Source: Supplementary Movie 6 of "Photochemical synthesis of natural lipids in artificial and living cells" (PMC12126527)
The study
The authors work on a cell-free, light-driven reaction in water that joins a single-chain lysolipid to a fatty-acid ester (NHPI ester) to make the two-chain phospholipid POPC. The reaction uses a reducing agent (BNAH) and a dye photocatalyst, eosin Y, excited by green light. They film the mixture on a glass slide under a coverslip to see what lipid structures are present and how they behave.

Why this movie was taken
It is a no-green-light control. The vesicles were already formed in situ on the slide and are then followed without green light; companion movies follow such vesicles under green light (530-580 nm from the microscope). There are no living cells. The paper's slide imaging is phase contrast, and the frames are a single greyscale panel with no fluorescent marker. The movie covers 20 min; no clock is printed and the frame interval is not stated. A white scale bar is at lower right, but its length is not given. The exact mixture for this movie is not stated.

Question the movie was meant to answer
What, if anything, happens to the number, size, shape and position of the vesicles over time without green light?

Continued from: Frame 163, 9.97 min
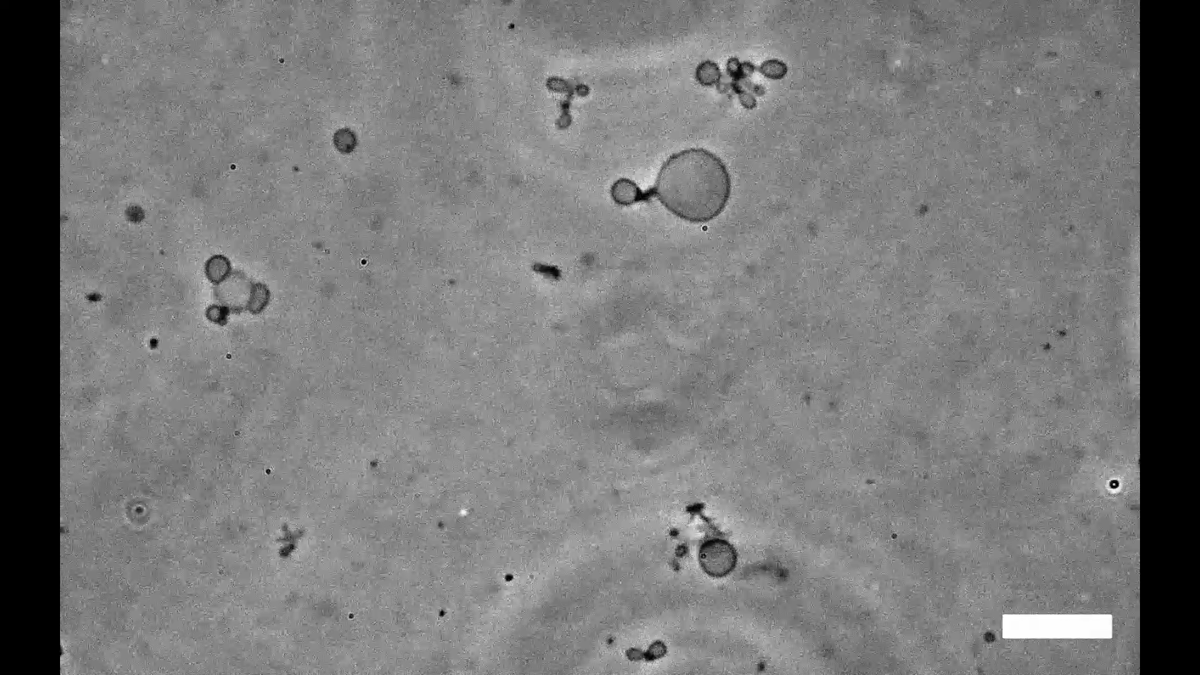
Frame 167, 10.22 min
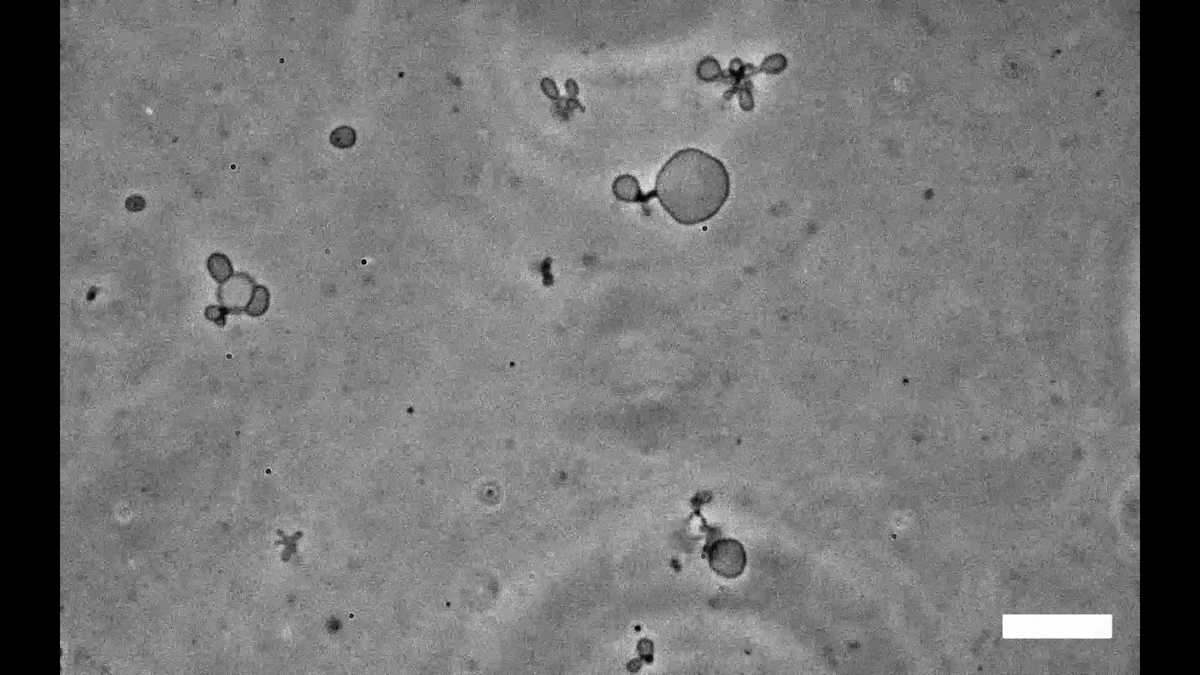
Without light-driven lipid supply, the vesicles keep their approximate sizes and the assemblies only flex. The strand on the free side of the lower single vesicle is now clearer. It sharpens into a dense head with a tapering tail, turns, shows as a short row of beads below the vesicle, then almost fades out. No link to the vesicle is visible when it is sharp, so it is probably a free, flexible chain of tiny vesicles or lipid grains tumbling through focus, although a blurred tether could be missed.

The vesicle itself moves a little away from the fixed dot, which now lies at its edge, confirming that the dot is not cargo. Its attached frame stays with it, and a small rounded lobe at the tip comes and goes.

In the cluster above the largest vesicle, the outer lobes now taper into thin stems, favouring lipid necks over broad adhesion. On the left cluster, the upper lobe lengthens from round to oval, which could be tilt or low-tension deformation. No division, fusion or rupture is evident.

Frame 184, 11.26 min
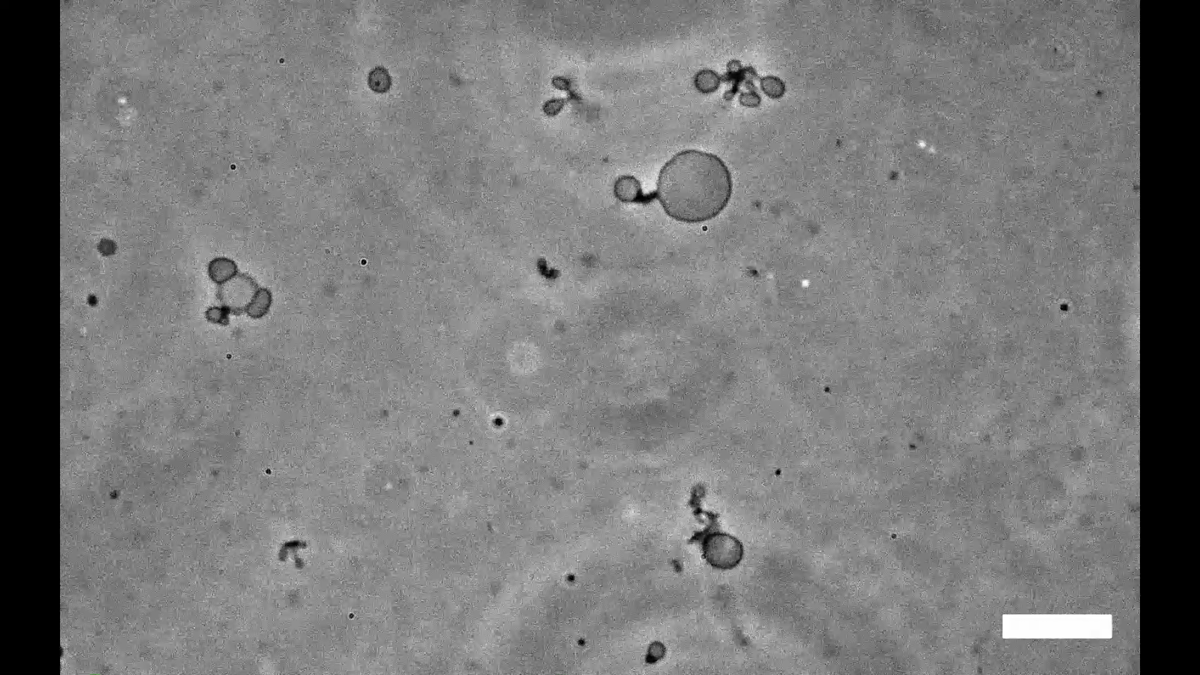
Without green light, thermal motion carries the free vesicles and swivels the attached ones, but two outlines have slowly widened. Since the start the largest vesicle has gained about 4% in diameter and the lower single vesicle roughly 6-10%, while the untethered vesicle has not changed. For a sphere, 4% means about 8% more membrane. Lipid already in the mixture could have entered these membranes, or swelling, flattening or height changes could widen the outlines; leftover reaction cannot be excluded.

The untethered vesicle wanders away from the left cluster, slightly oval, while the smaller free vesicle goes roughly the opposite way, which argues against one shared flow. A dark dot stays inside the untethered vesicle's outline as it travels, so it is probably enclosed or stuck to the membrane.

The filament beside the lower single vesicle lengthens into a thin curve, then swings from the vesicle's flank to point away below it before fading. Because it keeps returning to that side while pivoting, it may be tethered, though its attachment is not resolved.

The chain near the largest vesicle opens into about five lobes, then leaves two sharp and the rest blurred, again hiding lobes by tilt. The left cluster's upper lobe rounds up again, so its lengthening was reversible. No division, fusion or rupture is evident.

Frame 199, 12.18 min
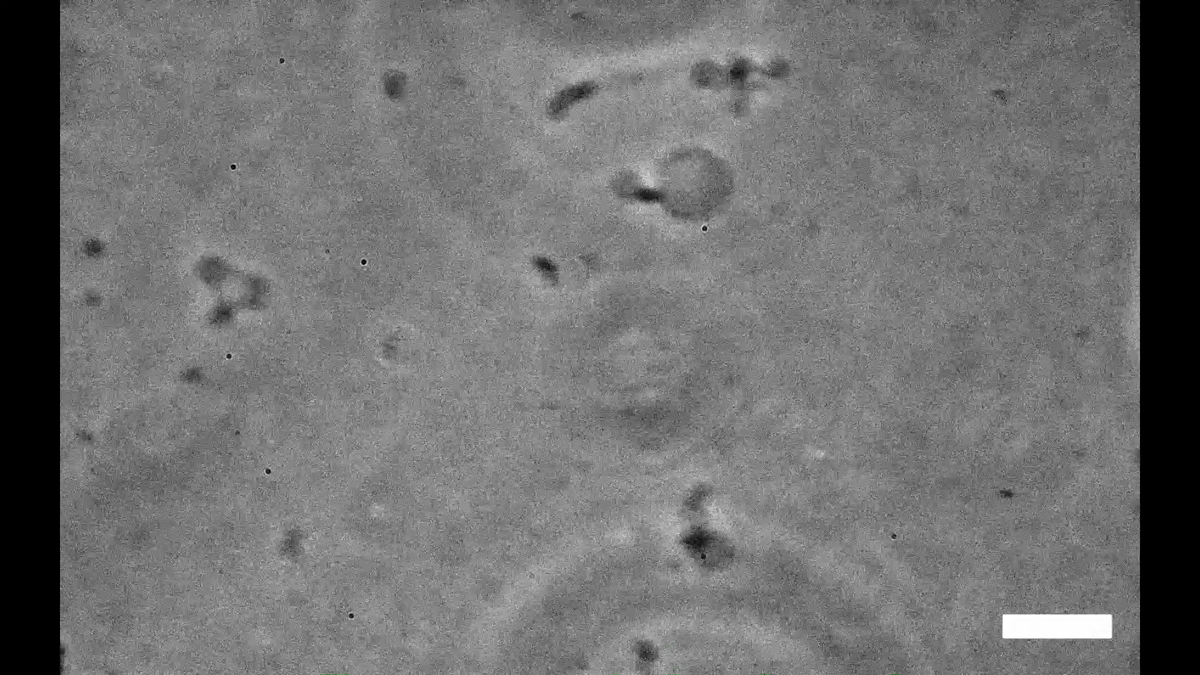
Without light-driven lipid supply, the vesicles keep their attachments, and the largest has stopped widening. The doublet at the lower edge spreads into lobes on both sides of its dense material, then closes again, repeating its earlier hinge. Beside the lower single vesicle, the lipid frame opens into a branched thread and folds back within seconds; the vesicle then turns slightly oval. The largest vesicle briefly becomes egg-shaped and rounds up, again fitting a low-tension bilayer.

At the end, every assembly blurs together but keeps its place, which points to a shift of focus rather than membrane breakdown; fine shape and lobe number cannot be judged there. The stationary dots stay sharp, so they probably sit in the camera or optics, not on the slide. Before the blur, no division, fusion or rupture is evident.

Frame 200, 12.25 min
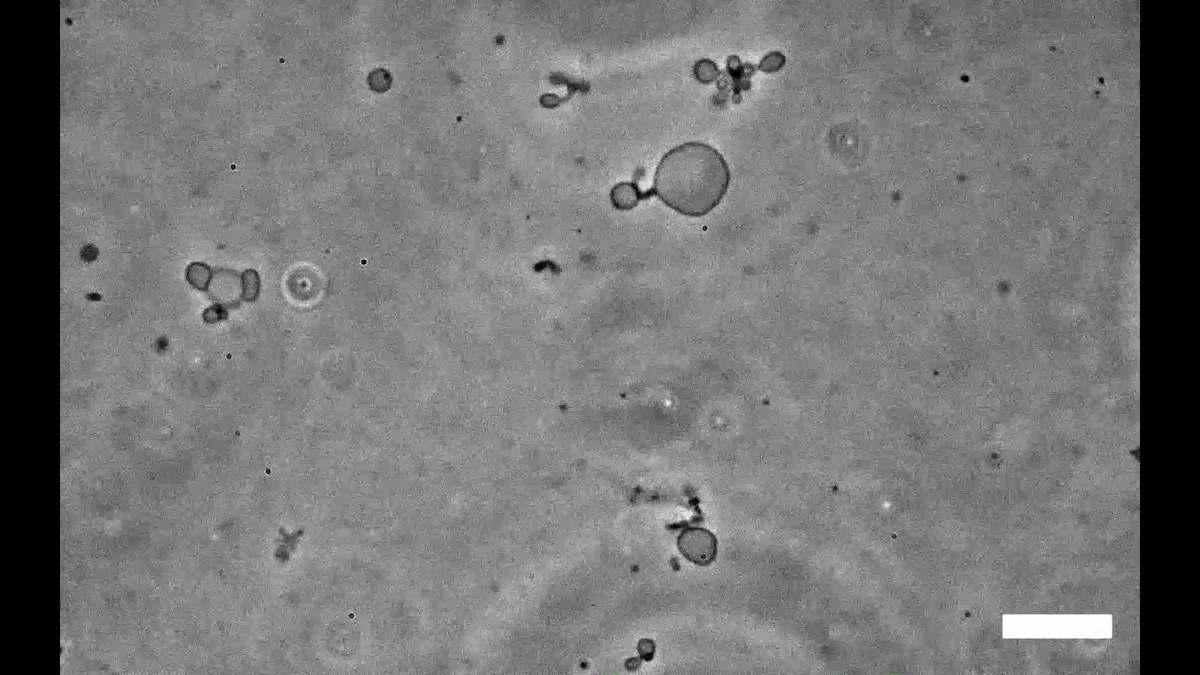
The vesicles and their attachments have survived the blur: within about four seconds every assembly sharpens again. Ruptured membranes could not plausibly rebuild the same arrangement that fast, so this confirms a focus shift. The largest vesicle returns at its earlier diameter, slightly egg-shaped, with its neighbour still linked. The many dots that reappear are therefore existing particles brought back into focus, not newly made lipid.

The assemblies have also been jolted. The left and upper clusters have turned more than they usually do in a few seconds, and the largest vesicle has moved about three times its usual step. The small junction lobe now stands on the opposite side of the link from where it has hung until now. A brief flow or knock accompanying the refocusing would explain all of this without any change in the lipid.

Refocusing also shows two kinds of contact. In the left cluster, the outer vesicle on the side nearest the largest vesicle lies flattened along the pale central one, suggesting broad adhesion. In the cluster above the largest vesicle, the outermost lobes instead project from a dense core with smaller lobes crowded around it, fitting narrow lipid links. The lower single vesicle keeps its branched frame, now with a grainy arm reaching sideways, probably unfolded or newly in focus. No net gain or loss of membrane is evident.

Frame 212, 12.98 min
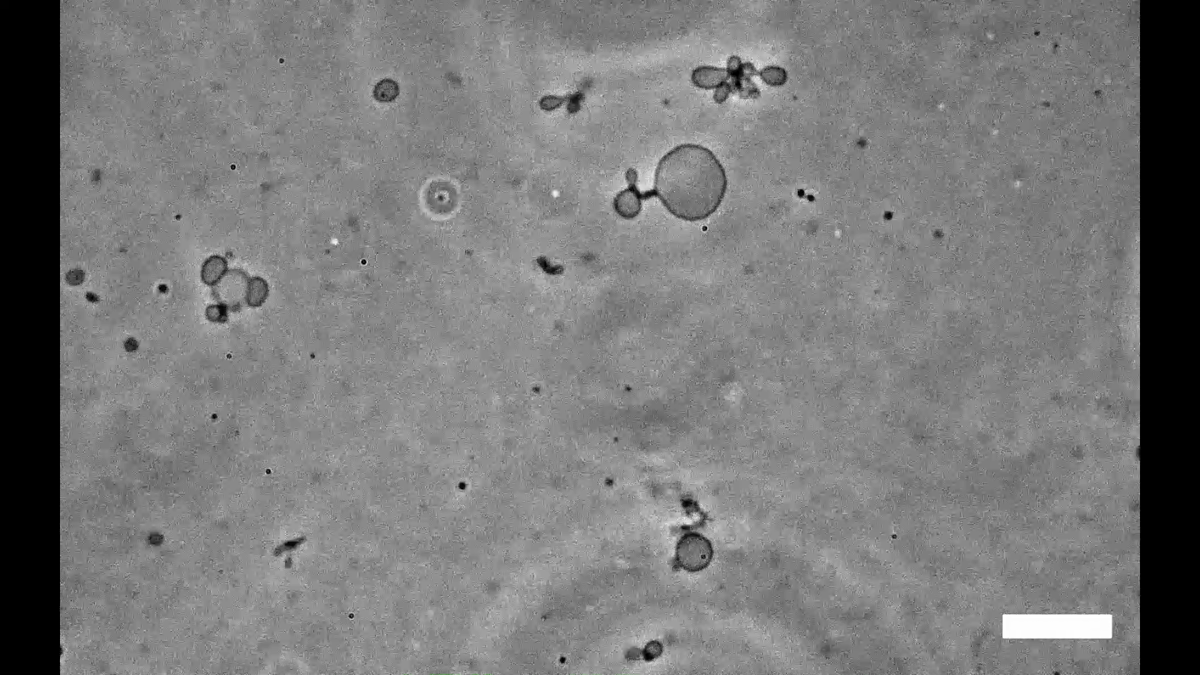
One vesicle in the cluster above the largest changes shape for good within a single frame. At about 12.3-12.4 min its outer round lobe, held by a narrow stalk, becomes a pear that opens broadly onto the dense core, nearly twice as long and about as wide as before, and it stays that way. Tilt alone would not be so sudden and lasting. The lobe probably fused with lipid or a small vesicle lying between it and the core, or its neck opened; both redistribute existing lipid and need no new POPC. Coming seconds after the jolt at refocusing, it may have been triggered mechanically.

Other changes look reversible. The grainy arm beside the lower single vesicle swings upward, sharpens into a forked thread with a small lobe, then blurs and largely disappears as the frame becomes more compact. A faint strand joins arm and frame before the arm fades, so it is probably a tethered chain turning out of focus rather than shed lipid. In the left cluster, the outer vesicle that lay flattened along the pale central one now bulges, so its flatness was partly tilt or reversible deformation.

The lobe by the largest vesicle's link ends sharp, apparently stalked to the smaller neighbour. The largest vesicle stays within its usual fluctuations. No division or rupture is evident.

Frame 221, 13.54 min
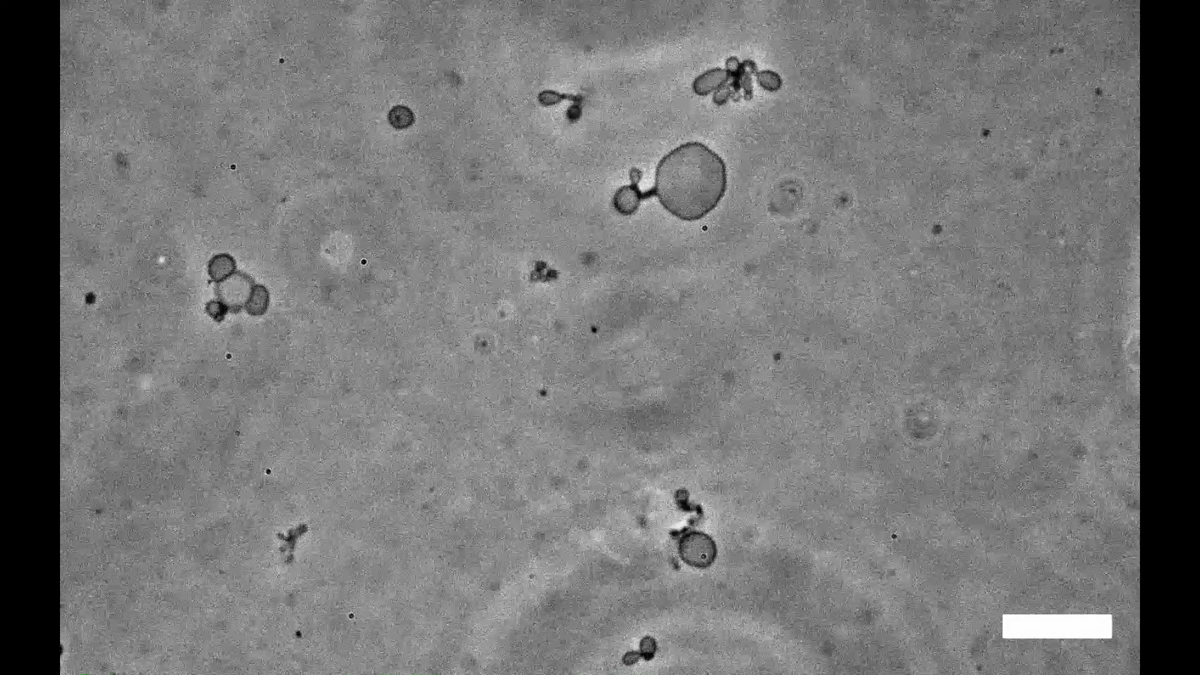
Without light-driven lipid supply, the vesicles keep their approximate sizes while their attachments swivel and their membranes flex. The largest takes on a blunt, many-sided outline at the end, again within the shape fluctuations expected of a low-tension bilayer. Its small junction lobe stays visible and attached throughout without clear growth, further weakening the budding reading.

The nearby chain stretches, fans into about four lobes, closes, then opens into a wide angle within half a minute, while the small aggregate below turns from a bent rod to a star, back to a rod and finally into four grains. Such reversals fit turning assemblies, not new lobes. Beside the lower single vesicle, the frame unfolds into a beaded arm ending in a round lobe.

In the left cluster, the pale central vesicle ends more angular where its neighbours meet it, probably pressed or pulled at adhesive contacts. The untethered vesicle wanders away from its earlier place, and its internal dot shifts within the outline, suggesting mobile cargo or rotation of the vesicle. No division, fusion or rupture is evident.

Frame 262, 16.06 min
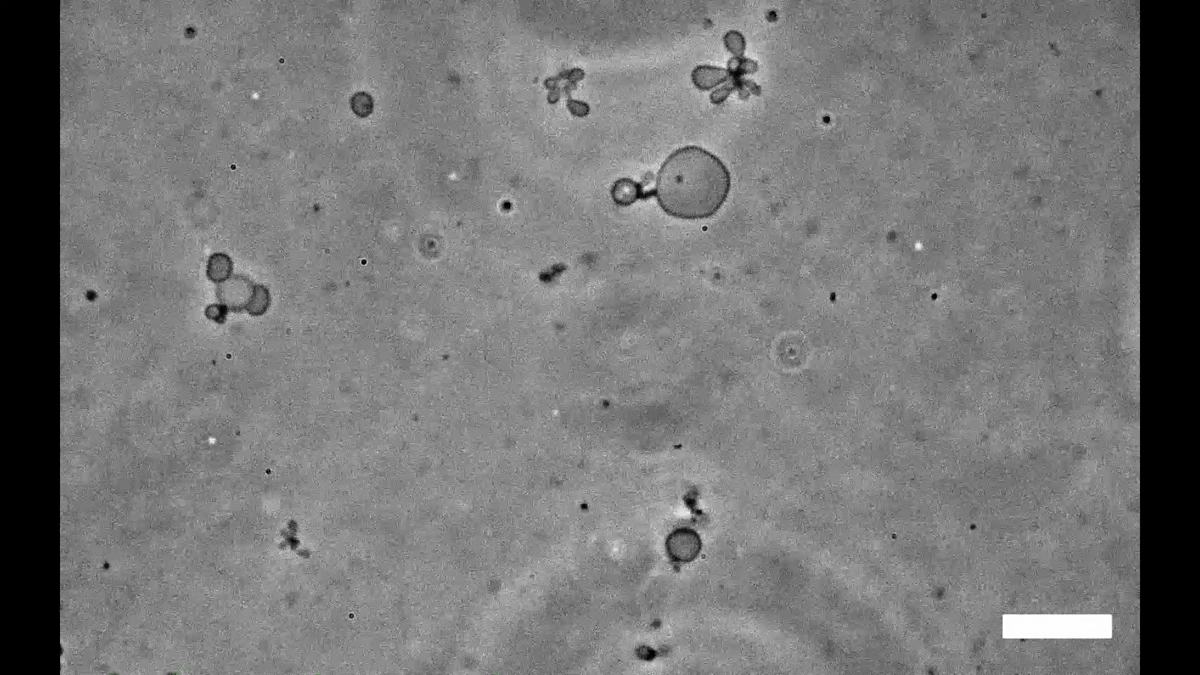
Without light-driven lipid supply, the assemblies pivot on lipid links. In the cluster above the largest vesicle, one outer lobe stays sideways for about a minute, then swings upright in roughly 40 s on its thin stem, while the pear-shaped lobe opposite keeps its broad base and place. The two are therefore joined to the core differently, one by a flexible neck and one by a wide opening or contact. The nearby chain straightens into a rod, then spreads into about five lobes as its long end lobe swings downward, again fitting hidden lobes coming into view.

The largest vesicle loses its many-sided outline and ends nearly round at an unchanged diameter. The small junction lobe tips from its upright stalk toward the largest vesicle and blurs beside the link, as a hinge would allow. A dot over the largest vesicle at the end could be a particle above or below it.

The lower single vesicle, by contrast, has become nearly a tenth narrower while staying sharp; it may be losing volume or lipid, or sitting at a different height. Below it a curved thread with beaded ends drifts with no attachment visible, so free threads probably exist and the earlier filament need not have been tethered. In the left cluster, the pale central vesicle looks rounder and softer, so its angularity was reversible or focus-dependent. The untethered vesicle wanders toward this cluster, its internal dot still with it. No division or rupture is evident.

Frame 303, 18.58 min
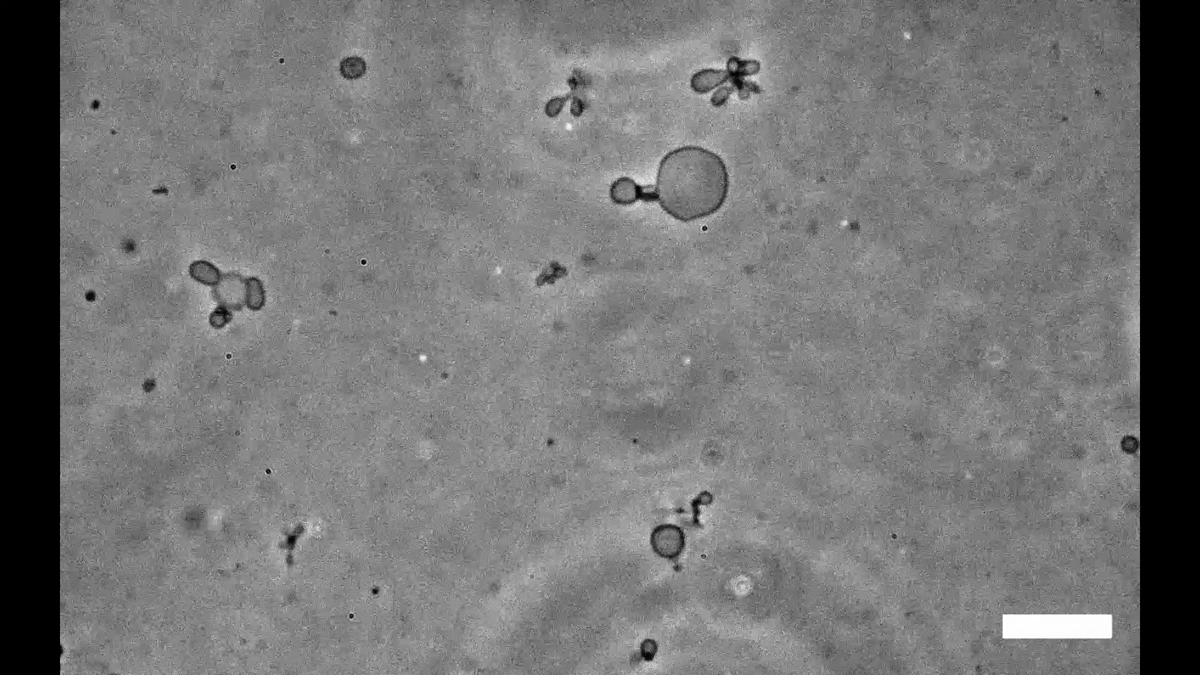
Without light-driven lipid supply, the assemblies keep turning and folding while the largest and untethered vesicles keep their sizes. In the cluster above the largest vesicle, the upright lobe swings outward on a visibly thin stem, returns upright, then blurs in place and fades near the end, so it has probably tilted out of the focal plane rather than been lost. The pear-shaped lobe keeps its new form. The nearby chain closes into a rod for most of a minute, then opens into a V.

The largest vesicle briefly becomes lopsided and ends slightly taller than wide. The dot over it soon disappears without disturbing the membrane, fitting a passing particle. The junction lobe stands on the smaller neighbour at times, then tips down beside the link.

The lower single vesicle moves off sideways until a clear gap shows between it and its dense frame, which stays nearly in place; any remaining link is unresolved. It also narrows slightly further. The frame unfolds into a bent thread ending in a tiny hollow vesicle, probably one previously hidden. In the left cluster, the upper lobe tilts outward and lengthens, while the outer vesicle nearest the largest flattens again, as reversible deformation or tilt would allow.

A small vesicle appears at the field edge, so it probably drifted in. The untethered vesicle moves away from the left cluster. No division, fusion or rupture is evident.

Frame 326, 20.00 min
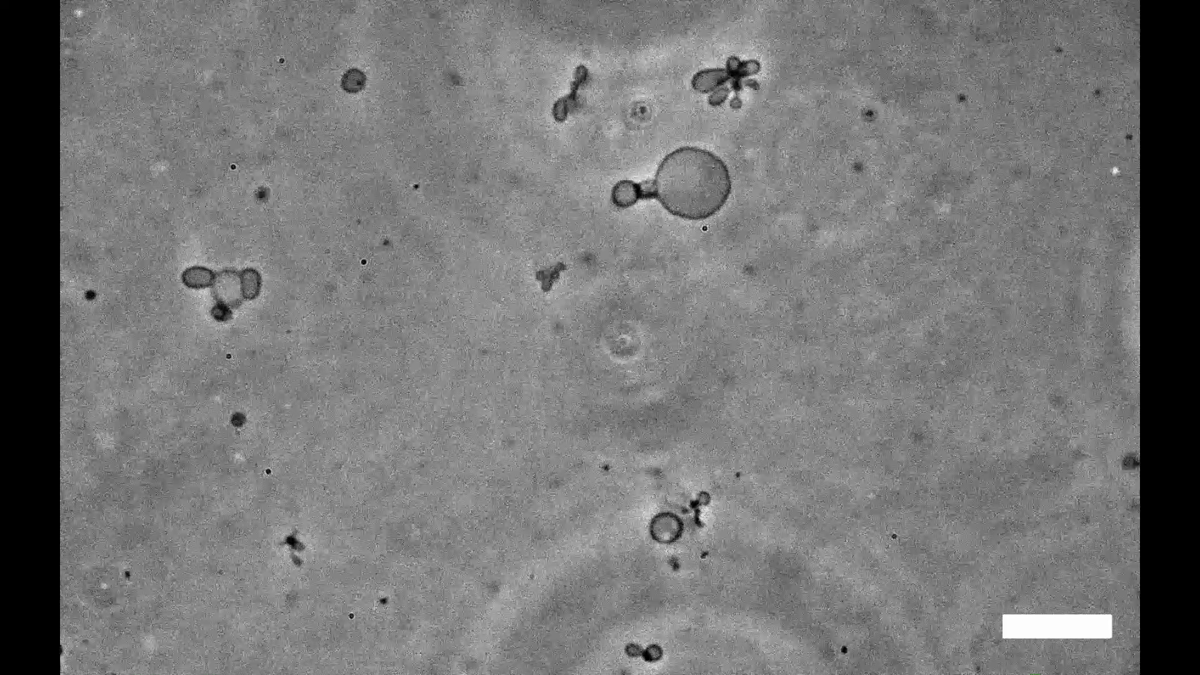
The assemblies end the 20 minutes with most attachments intact and no sustained growth since about 11 min. The largest vesicle goes from slightly tall to slightly wide at a steady diameter, about 4% above its starting value. A particle briefly interrupts its rim, but the outline is whole again within seconds and no shrinkage follows, so this was probably overlap rather than a pore. The lower single vesicle ends nearly a tenth narrower than at the start, and the untethered one is essentially unchanged, so sizes did not all move one way. The junction lobe repeatedly stands up and tips down beside the link, again hinging without clear growth.

The nearby chain spreads into about five lobes and then lines up. The small aggregate turns into a rod and reopens as three lobes, and the lower-edge doublet spreads again. In the left cluster, the upper lobe swings outward while staying attached. In the upper cluster, the faded lobe leaves a faint blur in its upright place for a while, which supports tilt out of focus, and the pear-shaped lobe persists.

Across the movie, thermal motion, flexible lipid links and low-tension bilayers explain most changes. The exception is the pear-shaped lobe's sudden opening at about 12.3 min, a probable fusion or neck opening. No division or rupture is evident. Events out of focus could be missed.

